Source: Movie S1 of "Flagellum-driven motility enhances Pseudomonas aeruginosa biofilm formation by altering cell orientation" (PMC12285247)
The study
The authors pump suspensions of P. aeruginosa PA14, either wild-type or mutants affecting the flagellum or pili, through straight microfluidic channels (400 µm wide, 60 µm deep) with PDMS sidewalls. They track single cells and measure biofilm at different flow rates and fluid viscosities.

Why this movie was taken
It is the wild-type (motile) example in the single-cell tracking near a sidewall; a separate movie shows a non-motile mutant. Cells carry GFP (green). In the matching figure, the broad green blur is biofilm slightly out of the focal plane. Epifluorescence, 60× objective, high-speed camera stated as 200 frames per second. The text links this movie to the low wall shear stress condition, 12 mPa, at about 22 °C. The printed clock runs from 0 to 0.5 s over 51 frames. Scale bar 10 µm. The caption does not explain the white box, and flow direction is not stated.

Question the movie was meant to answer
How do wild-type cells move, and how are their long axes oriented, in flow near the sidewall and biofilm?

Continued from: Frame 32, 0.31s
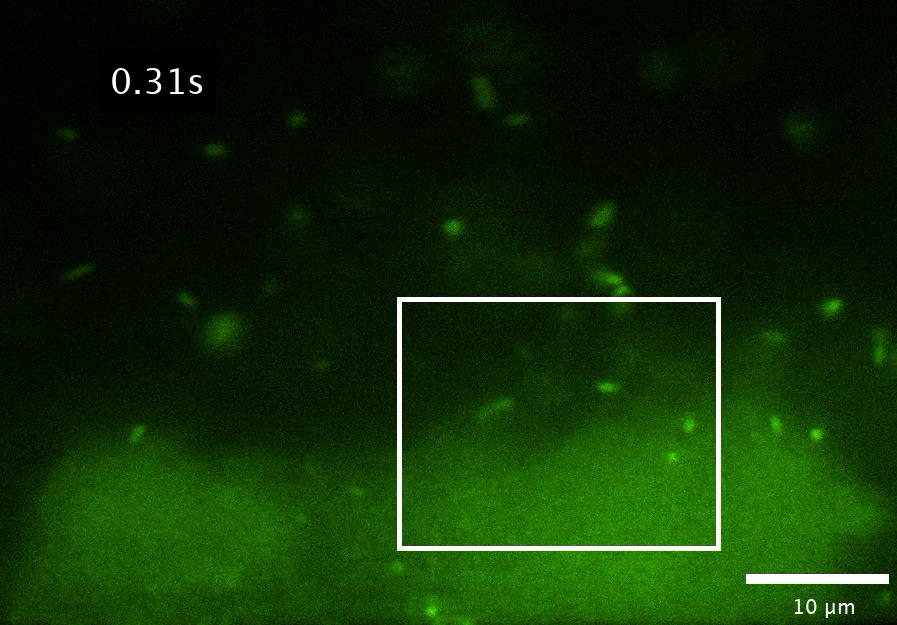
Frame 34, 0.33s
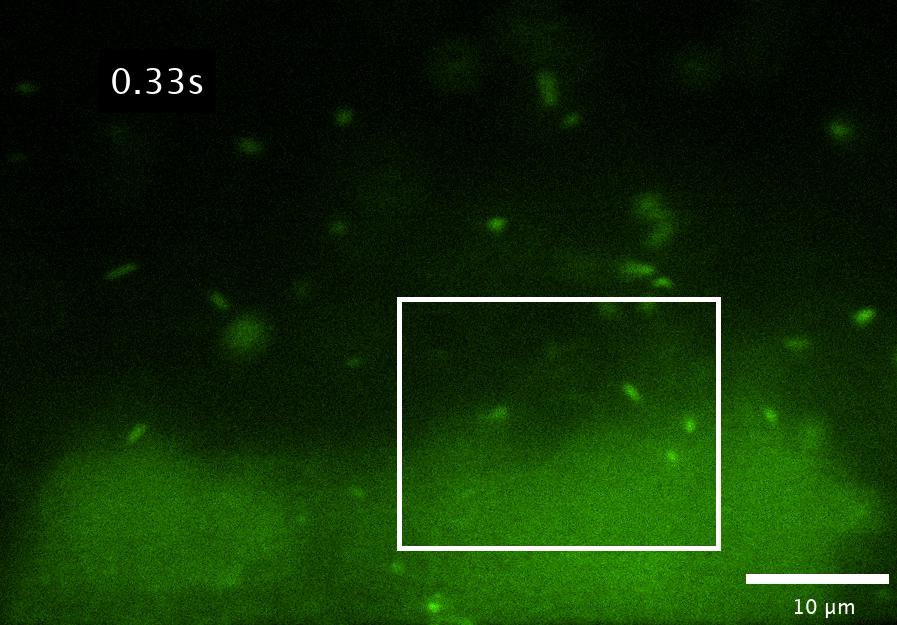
The follower that passed the long rod now tips toward the biofilm faster than shear can turn it. It goes steadily from near-level to about 50°, downstream end wallward, while shear allows at most 14° and least near alignment, so flagellar steering or wobble probably contributes. It slows to about 85 µm/s and nears the wall by about 0.3 µm. The long rod again barely drifts, so its upstream shift was brief. Its upstream half dims and its image shortens, suggesting tilt through the depth; a loose tether or slow layer still fits.

Over the right-hand mound, the upstream swimmer continues along its axis at about 40 µm/s, mostly outward, while its neighbour blurs out of focus. A rod just outside the box levels by about 15° against shear, reversing its earlier dip, as wobble or steering could do. Farther out, a blurred cell drifts at 240 µm/s beneath one at 155 µm/s, strengthening the case for depth differences. The left-mound cell leans over but stays put.

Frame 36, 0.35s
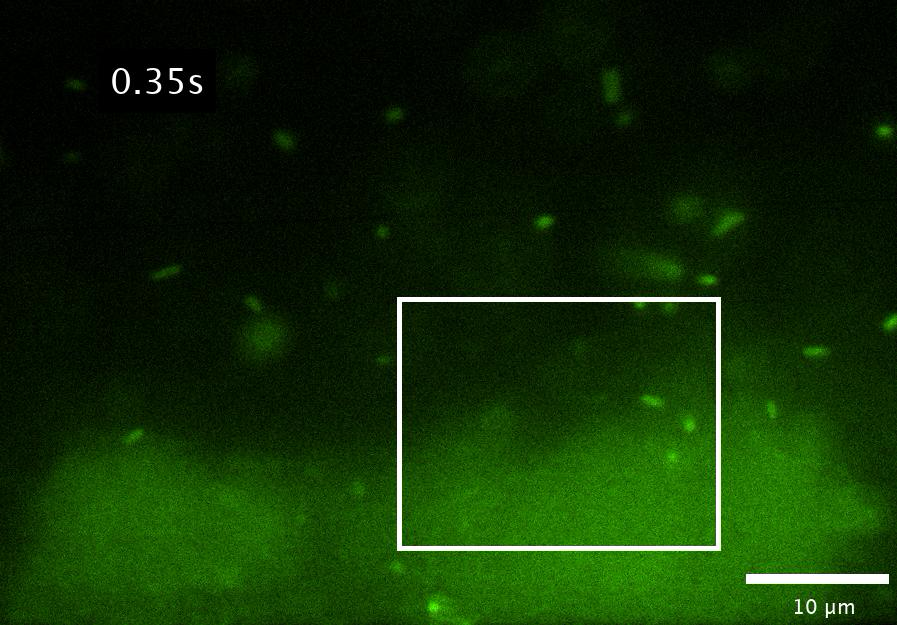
The follower reverses its dip and levels against shear. Its tilt falls from about 50° to 20° in two steady steps, while it drifts at about 75 µm/s and nears the biofilm by 0.6 µm. Shear would steepen a rod tipped this way, so the rocking supports flagellar wobble or steering, with thrust probably aiding the approach. The long rod still barely drifts but dissolves into a faint blur, so it has left the focal plane. A loose tether or a slow layer remains possible.

Over the right-hand mound, the upstream swimmer turns nearly upright in the shear sense. It stops advancing upstream and its outward progress slows to about 20 µm/s, perhaps as its thrust swings across the flow.

The fast blurred cell comes into focus as a 2.5 µm rod tilted about 40°, still drifting near 250 µm/s. Another fairly sharp cell at similar wall distance drifts at 165 µm/s, so depth differences may not explain the whole spread; opposing swimming could contribute. The left-mound cell keeps leaning downstream, nearly in place.

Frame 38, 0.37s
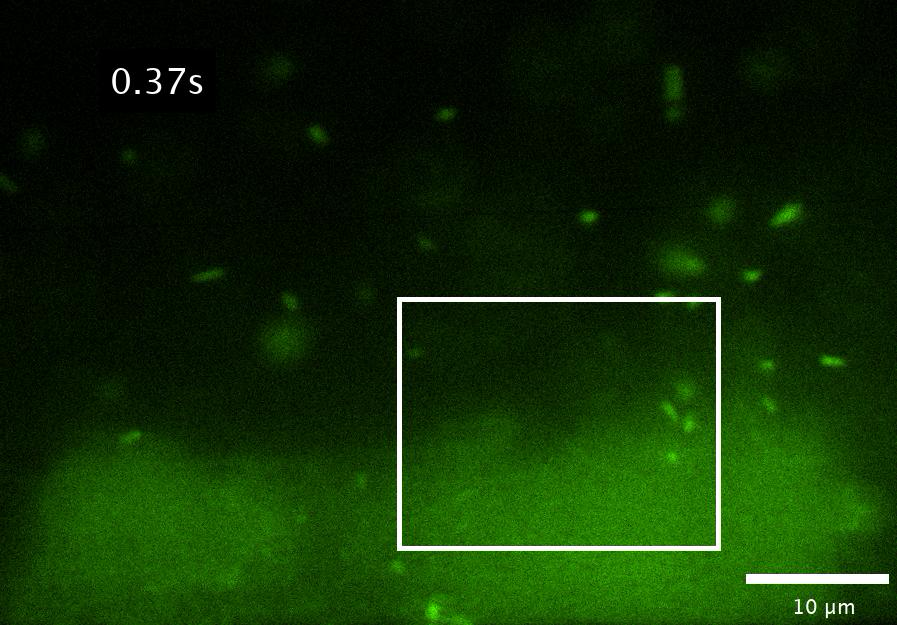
The follower steepens again and keeps closing on the biofilm. It tips from about 20° to roughly 50°, mostly in the first 0.01 s. This is the shear sense, but too fast for shear alone and opposite to its last swing, so wobble is the likelier cause. It drifts at about 60 µm/s and nears the wall by 0.6 µm, which thrust of about 40 µm/s along its tilted axis would explain. It is now within 2 µm of a stationary, probably attached cell, without visible contact.

A near-level rod past the box also moves 0.7 µm wallward. Its tilt of 10° or less is too small for axial thrust to explain this, so flow may bend toward the wall behind the mound, a deflection I gave little weight earlier. In other work, shear over protruding surfaces steers swimming P. aeruginosa toward their leeward side (PMC7275075).

The fast rod farther out steepens by about 20° against shear, then drops back, while drifting near 200 µm/s. The upstream swimmer over the right-hand mound likewise leans back against shear. The left-mound cell nearly levels in place: it has now turned almost half way round about its own middle since 0.24 s, steadily in the shear sense, without leaving its spot.

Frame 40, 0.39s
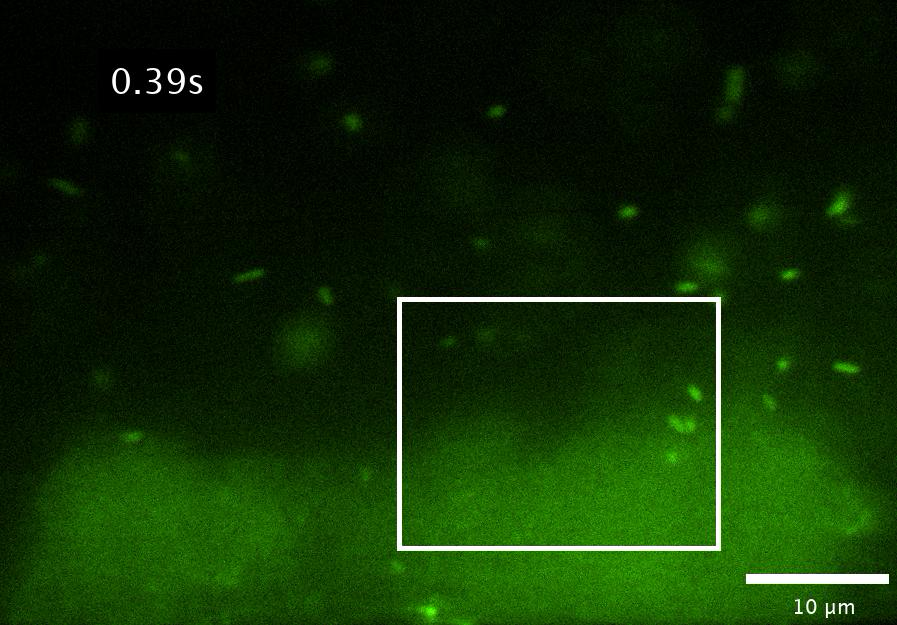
Two swimmers now collect near the biofilm, and the follower reaches the stationary, probably attached cell, at least in projection. It closes about 0.9 µm on the wall while its drift falls to 25–30 µm/s, still tilted with its downstream end toward the biofilm. Their images touch by 0.39 s and the stationary cell is not displaced. Thrust near 50 µm/s toward the biofilm would explain the approach, but neither binding nor contact in depth can be confirmed.

Just outward of them, a blurred cell comes into focus, drifting only about 40 µm/s. It lies near-level at 0.38 s, then steepens by some 40–50° within 0.01 s, in the shear sense but far too fast for shear.

The near-level rod past the box rocks about 20° one way and back while moving another 0.5 µm wallward, a clear case of wobble over continued inward deflection. The fast rod farther out becomes V-shaped, as if a second short cell overlaps its wallward end, so its apparent swing cannot be read as wobble. By contrast, a two-lobed upright cell in the outer stream leans only about 15° downstream, near the rate shear allows. The left-mound cell levels in place.

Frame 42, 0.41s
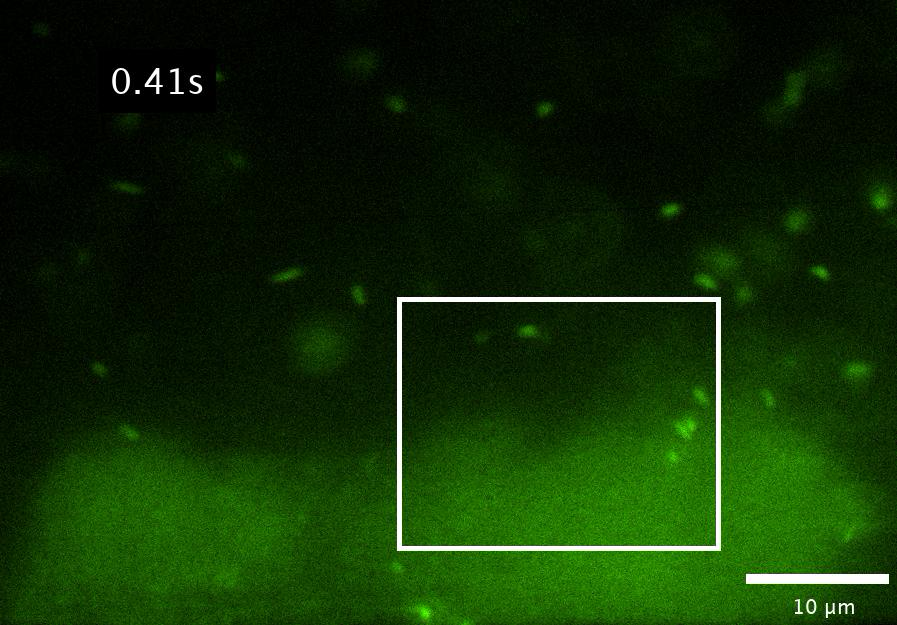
The cell just outward of the newly met pair gives the clearest sign yet of flagellar wobble. It drifts only about 20–30 µm/s, yet its tilt swings from about 50° to near-level and back over two 0.01 s steps, repeating the swing before 0.39 s. One possible rhythm is 50 Hz, though this sampling could disguise a faster one. The follower does not stop at the stationary cell: it slides about 0.6 µm along its upstream side toward the biofilm, while the stationary cell stays within 0.1 µm. It is passing rather than binding, at least so far.

Just above the box, a rod tips about 45° in the shear sense, downstream end wallward, yet moves 0.3 µm outward. Its 60 µm/s drift, against 100 µm/s nearby, suggests upstream, outward swimming. A cell above the left mound moves 0.6 µm outward with almost no drift, also favouring propulsion.

The two-lobed outer cell now looks more like two cells: its inner lobe lags at 180 µm/s against 205 µm/s. The left-mound cell rotates past level and so completes a half-turn on the spot in about 0.17 s, several times faster than passive tumbling at this shear, so its flagellum probably drives the spin.

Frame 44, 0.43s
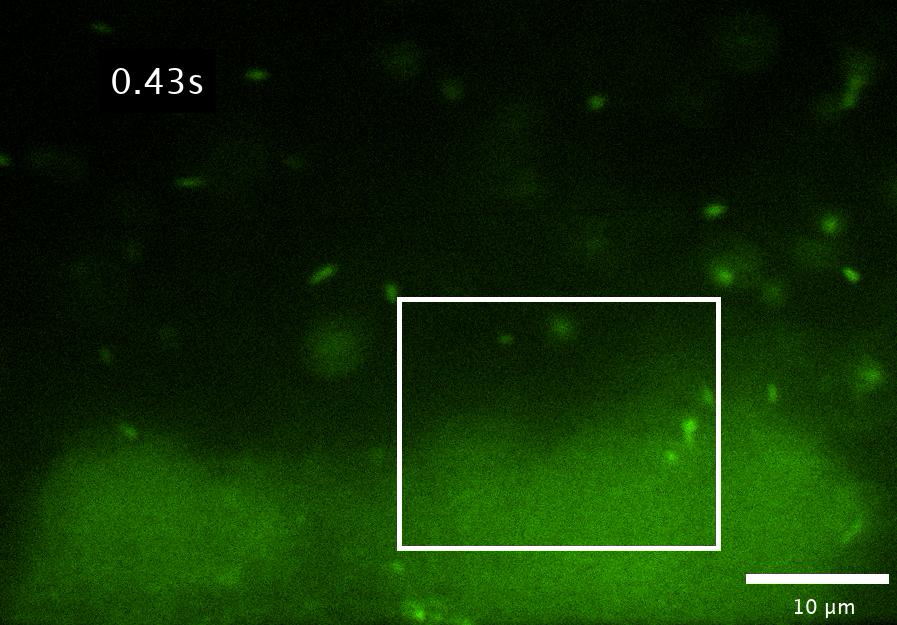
Flagellar rocking persists close to the biofilm. The slow cell just outward of the stationary cell swings from about 50° to near-level and steep again, a third repeat at the same apparent rhythm, though it also fades. The outward-moving cell just above the box levels and re-tips. It gains another 0.5 µm from the wall, so upstream, outward swimming remains likely. A short rod beyond it rocks similarly while drifting at 105 µm/s.

The cell above the left mound swims a further 0.9 µm outward while drifting only about 0.4 µm. Upstream of the box, a long rod steepens from about 15° to 30° against shear, whereas the wall-parallel cell inside shrinks to a diffuse spot, probably turning through the depth.

The follower keeps moving inward, about 0.5 µm in 0.02 s, and now lies beneath the stationary cell on its biofilm side, dimming as it goes. Its slow, steady travel past an unmoved neighbour fits swimming into the biofilm's shelter better than capture by that cell. Deep over the biofilm, a bright spot shifts about 0.5 µm upstream and dims, so not all the spots I called attached are firmly fixed.

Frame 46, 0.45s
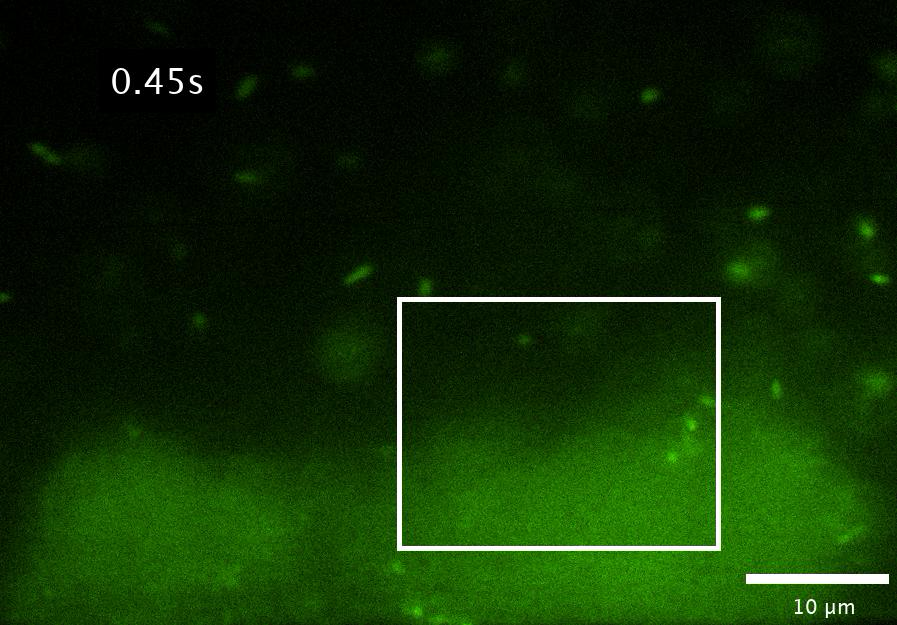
Rapid rocking continues, but it is less regular than I suggested. The slow cell just outward of the stationary cell passes from steep at 0.43 s to near-level at 0.45 s without the expected alternation, so my possible 50 Hz rhythm is not a steady beat. A rod beyond the box levels by about 25° against shear within 0.01 s while drifting near 100 µm/s, as wobble or steering could do.

Outward swimming also persists. A cell downstream of the left mound's crest moves about 1.1 µm from the wall while drifting at 110 µm/s and sharpening. Flow descending behind the mound should not lift it, so thrust is likely. The slow cell just above the box gains another 0.3 µm and levels again.

By contrast, the long rod upstream of the box keeps its tilt near 30–35° and its wall distance while drifting at 125 µm/s, so not every cell visibly wobbles.

The follower, on the biofilm side of the stationary cell, moves slightly further in and fades out, either going deeper in the channel or merging with the biofilm's glow. The stationary cell is left where it has been all along.

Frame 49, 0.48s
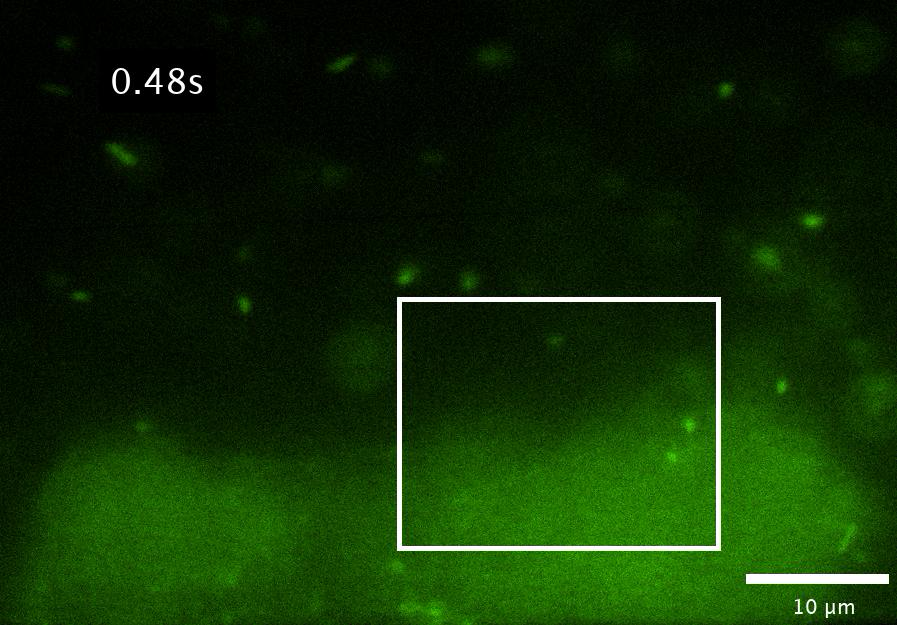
Swimmers continue to cross streamlines in both directions. The steep cell downstream of the left mound moves another 1.1 µm outward while drifting at 105 µm/s; thrust near 40 µm/s along its axis would suffice. A tilted rod far out climbs 1.7 µm while leaning over by about 20–25° in the shear sense, close to the 21° shear allows, so thrust and passive rotation can act together. Above the mound, the slow outward swimmer gains 0.8 µm as it rocks, while a near-level neighbour moves 0.6 µm wallward, weakening a shared deflection of flow as the cause.

The cell that spun in place atop the left mound begins to move off, about 0.6 µm downstream and 0.4 µm outward, fading as it goes.

On the downstream flank of the right-hand mound, a rod turns steadily against shear from about 30° to 60° without travelling, probably flagellum-driven while held or in sheltered fluid.

The long rod upstream of the box shortens and blurs, consistent with turning through the depth. The rocking cell near the stationary cell fades away, while the stationary cell itself stays put.

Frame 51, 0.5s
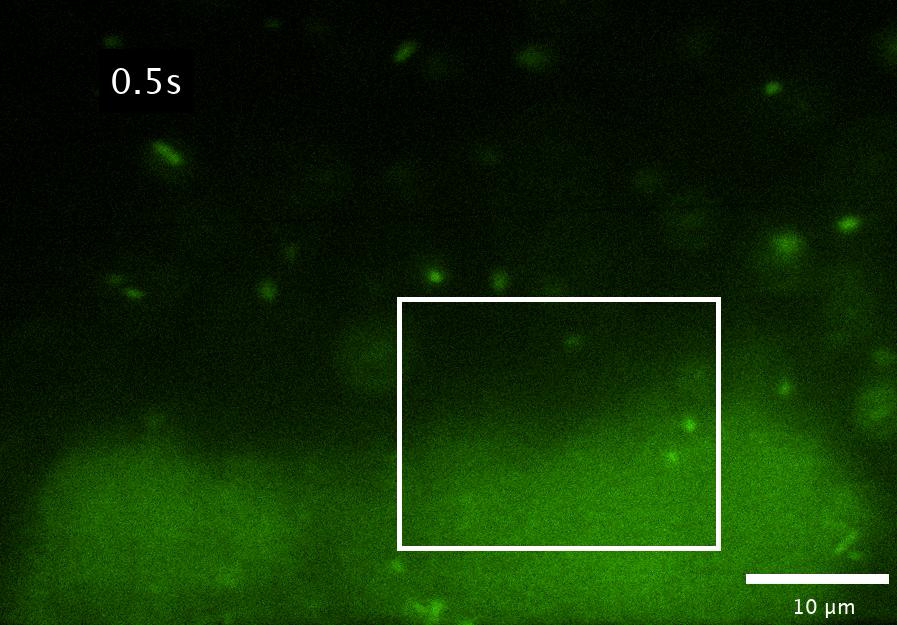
Swimmers keep crossing streamlines to the end. The steep cell downstream of the left mound gains another 0.9 µm from the wall while drifting at 80 µm/s, then rounds up and blurs, probably tilting through the depth. At the same wall distance, a near-level rod drifts at 185 µm/s. That gap is too large for typical swimming alone, so depth probably contributes.

The cell that had spun atop the left mound leaves, moving about 0.8 µm downstream and 0.4 µm outward in 0.02 s as it fades. It is no longer held, or has risen into moving fluid.

The far-out climber rises a further 0.8 µm while steepening by about 15° against shear, reversing its earlier lean, as steering or wobble could do. By contrast, a rod tilted about 35° drifts at 165 µm/s without changing wall distance, so tilt alone does not demonstrate crossing.

The rod on the right-hand mound's flank levels by about 15°, undoing part of its previous turn, while its lower pole stays nearly fixed. This favours pole attachment. The stationary cell over the biofilm also stays put.

Over this half-second, wild-type cells show drift, shear rotation and probable flagellar steering together. In the study's non-motile movie, sharp cells stay on their streamlines and never swing this fast, which supports that reading.

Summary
Flow carries *P. aeruginosa* past an uneven sidewall biofilm. Drift is about 250–290 µm/s for the fastest outer cells, 150–200 µm/s for many others at similar wall distances, and often below 150 µm/s near the mounds. Shear turns each rod, most slowly when it is aligned with the flow. Flagellar thrust probably adds rotation and movement across streamlines.

At 0 s most sharp cells lie nearly parallel to the wall. By 0.18–0.20 s, two rods in the box steepen and pass upright in the shear sense. From 0.23 to 0.33 s the long rod almost stops and leans over, while its follower drifts past. The follower then rocks both with and against shear and closes on the biofilm. It meets a stationary cell in projection at 0.39 s, slides past it toward the biofilm and fades by about 0.45 s, leaving that cell unmoved; capture is not shown. Three cells that sat almost still at the mounds leave: one climbs off the right-hand mound's upstream flank (0.03–0.29 s, about 4 µm), one leaves its downstream shoulder (from 0.29 s), and one spins atop the left mound, then departs (0.45–0.50 s). The mounds do not visibly change; half a second is too short to see growth.

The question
Largely answered in kind, not in numbers. Wild-type cells drift downstream yet change wall distance in both directions, and some near the biofilm make little downstream progress or move upstream. Their long axes are not fixed along the flow: they range from wall-parallel to upright, and some turn through the depth. Compare the wall-parallel cells at 0 s with the steep boxed rods at 0.18 s, the tilted rod at 0.29 s and the near-wall encounter at 0.39 s. Shear at 12 mPa allows about 7° per 0.01 s, perhaps 10° over the mounds. About a fifth of the 0.01 s steps of well-resolved rods exceed 15°, some against shear. In the study's non-motile (ΔfliC) movie none did, and sharp cells moved across the flow at under 1 µm/s. That points to the flagellum. Depth differences, local flow around mounds, absence of visible biofilm in the mutant movie and the small sample prevent a firm orientation distribution.

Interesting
1. Upstream swimming and departure over the biofilm (0.12–0.18 s; 0.29–0.35 s). Mounds may shelter fluid in which swimmers can explore, recolonise or leave. I am moderately confident, because cells travelled along their own axes near 35–40 µm/s, within PA14's measured swimming speed (PMC7275075). Flagellar rotation also shortens surface residence in other, stronger flow (PMC12802323). Recirculation remains possible. Tracer beads, or flagellar mutants over similar mounds, would test this.

2. Near-arrest of the long rod (0.23–0.33 s). A flagellum, pilus or matrix strand may briefly hold cells before attachment. My confidence is low: the supposed fixed pole later moved, and swimming in a slower layer could look similar. Labelled flagella, pili and matrix, plus pilus mutants and depth-resolved tracking, would separate these.

3. Rapid rocking (0.37–0.43 s) and spinning in place (0.24–0.43 s) near the biofilm. Off-axis flagellar thrust could wobble the body and change how often a pole meets the surface. The left-mound cell turned a half-turn about its own middle in about 0.17 s, several times faster than passive tumbling should be; cells tethered by the flagellum also spin in other work (PMC6855561). I am fairly confident of both motions, but not of their cause; the rocking rhythm became irregular by 0.45 s and may be aliased. Faster imaging with stained flagella, comparing paralysed-flagellum mutants, would test it.

